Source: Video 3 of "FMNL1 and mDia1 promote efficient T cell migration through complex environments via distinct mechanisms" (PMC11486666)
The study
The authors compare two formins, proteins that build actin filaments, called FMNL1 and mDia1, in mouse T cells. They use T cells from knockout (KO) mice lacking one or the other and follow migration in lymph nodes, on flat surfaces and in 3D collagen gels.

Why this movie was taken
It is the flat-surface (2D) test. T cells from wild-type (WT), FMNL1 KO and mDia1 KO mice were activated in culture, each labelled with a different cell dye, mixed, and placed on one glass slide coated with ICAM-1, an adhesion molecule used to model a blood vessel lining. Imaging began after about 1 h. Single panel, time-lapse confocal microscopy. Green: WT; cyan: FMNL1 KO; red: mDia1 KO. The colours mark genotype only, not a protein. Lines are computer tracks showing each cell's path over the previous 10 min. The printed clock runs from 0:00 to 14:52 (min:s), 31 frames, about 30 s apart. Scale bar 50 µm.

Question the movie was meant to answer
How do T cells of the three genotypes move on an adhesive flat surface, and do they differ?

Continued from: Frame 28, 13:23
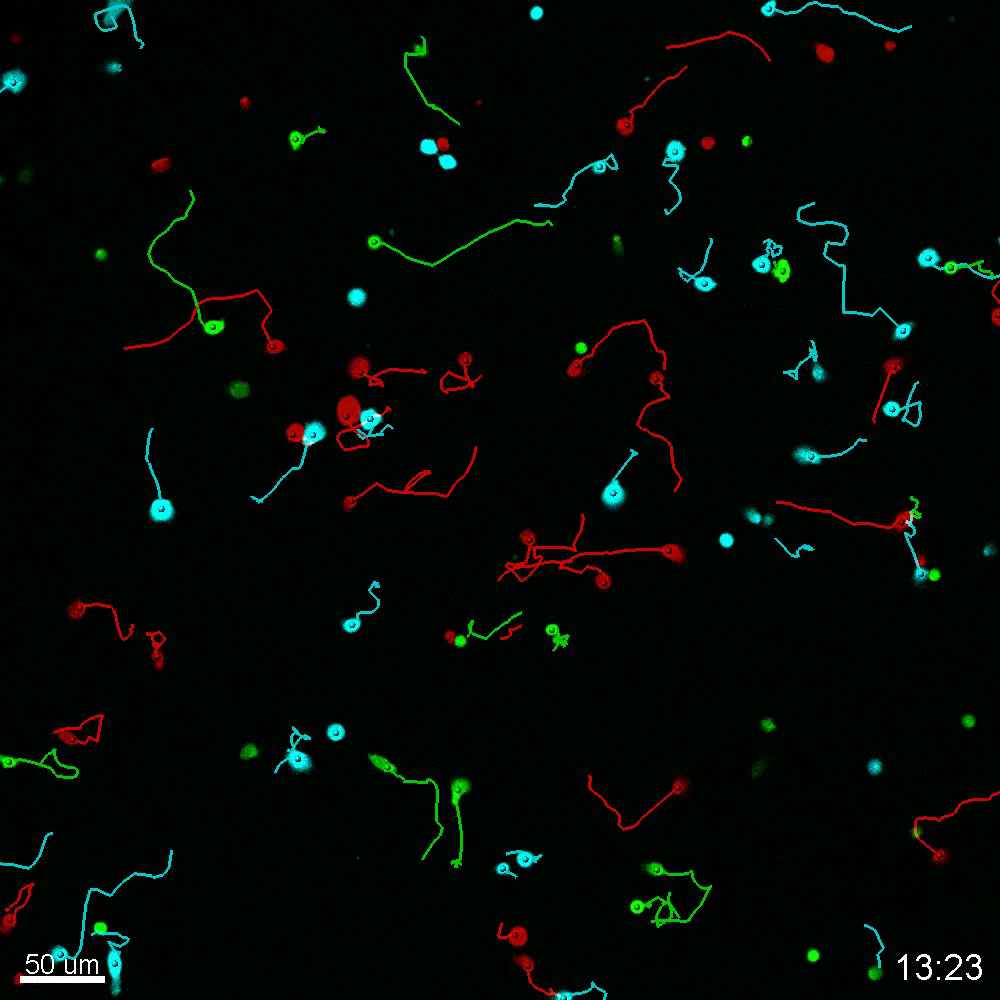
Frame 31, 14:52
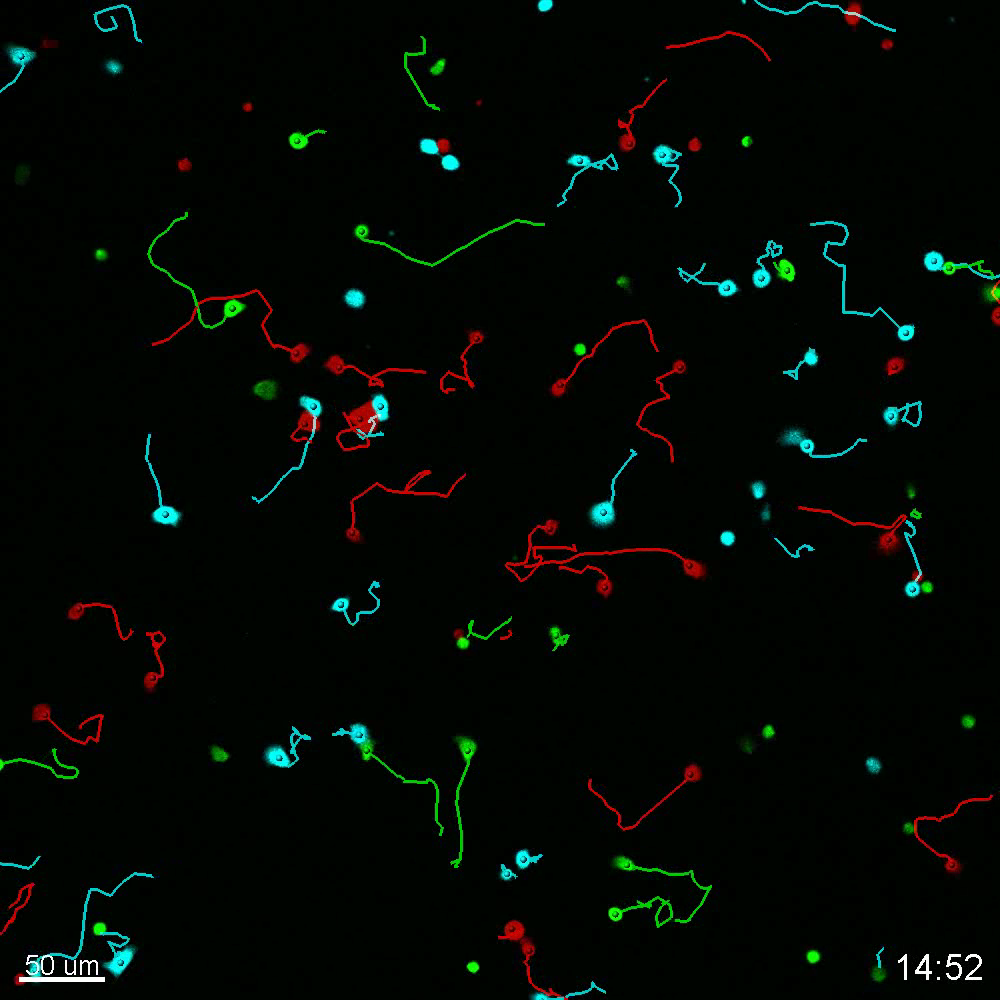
T cells of all three genotypes are still crawling as the movie ends. The same mDia1 KO leader turns and nets about 28 µm in 90 s, so it has stayed near 20 µm/min for the whole movie. The best wild-type cell nets about 24 µm and the best FMNL1 KO cells 15 to 17 µm. FMNL1 KO leaders trail here, but over all followable cells the mean speed, about 5.6 µm/min for wild type, 5.6 for FMNL1 KO and 6.2 for mDia1 KO, does not separate the genotypes.

Neither formin is indispensable here, probably because Arp2/3 protrusion, LFA-1 traction and the remaining formins suffice without confinement.

A resting FMNL1 KO cell sets off and meets the spindle-shaped wild-type cell, which shortens and stalls on contact. In one mixed pair the FMNL1 KO cell slides to the front of its mDia1 KO partner; in another, the large mDia1 KO cell broadens against its FMNL1 KO neighbour.

The coupled FMNL1 KO cells pull apart into a diffuse front body and a compact rear one, again fitting two attached cells. The two probable FMNL1 KO daughters are now about 15 µm apart and taper toward each other, still joined by a thin strand, so their division is not quite complete.

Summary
Activated T cells crawl on ICAM-1 by a known cycle: Arp2/3-branched actin pushes the front, LFA-1 grips the substrate, and myosin II draws in the rear. This movie shows the crawling but none of these proteins. At 0:00 all three genotypes include round and polarised cells. By 1:58 cells of each are moving in scattered directions, as expected for self-driven migration. From 3:57 they alternate runs, pauses, turns and reversals, with fast cells covering about 10–21 µm/min. Resting cells elongate and set off, and runners round up and stop, so polarity is repeatedly gained and lost, probably as protrusion and adhesion strengthen or fail. Some runs last: one wild-type cell ends about 160 µm from its start, a faint untracked one gets about 170 µm away, and one mDia1 KO cell stays near 20 µm/min throughout. Mixed pairs and clusters slow some cells, while others slide past, push or tow their neighbours. Crawling continues at 14:52, so neither formin alone is indispensable here, probably because Arp2/3 and the remaining formins suffice.

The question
The movie answers largely, for one field. Wild-type, FMNL1 KO and mDia1 KO T cells all polarise, crawl and turn on ICAM-1 (paths at 3:57, 7:55, 11:53 and 14:52). Mean speeds over all followable cells are about 5.6, 5.6 and 6.2 µm/min, with no detectable difference. Cells that net over 10 µm in some two-minute stretch number 22 of 29, 29 of 37 and 34 of 39, and straightness is near 0.5 in each. FMNL1 KO leaders trail late on, but their population does not. Earlier work reported less straight paths, with only modestly lower speed, for mDia1-deficient T cells on ICAM-1 (PMC3832380); that loss of straightness is not evident here. Small deficits remain possible: this is one slide, some crawling cells carry no computer track, and some moving cells are pushed or towed. Replicates with dyes swapped are needed. Nothing here tests confined migration, where FMNL1 is known to matter (PMC7308091).

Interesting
First, an FMNL1 KO cell probably finishes dividing. A two-lobed body narrows at its waist, its equal halves part from about 6 to 15 µm between centres, and from about 7:55 a thin strand joins them to the end. I am fairly confident, though loosening neighbours joined by a membrane tether could look alike; DNA and tubulin labels would decide.

Second, a large mDia1 KO cell and an FMNL1 KO cell stay together throughout, swapping leader and follower, while other cells pass their neighbours freely. I am fairly sure the contact persists, but not why. ICAM-1 on activated T cells could bind a partner's LFA-1; an ICAM-1-deficient partner, with the slide coating unchanged, would test this.

Third, some round cells seem to hitchhike. A wild-type cell still for over nine minutes moves about 16 µm only while an mDia1 KO cell presses on it, then stops; an FMNL1 KO cell leaves a cluster with two attached cells. Passive transport is likely, but contact could also switch on crawling. An actin reporter in the passengers would show whether they build a front of their own.

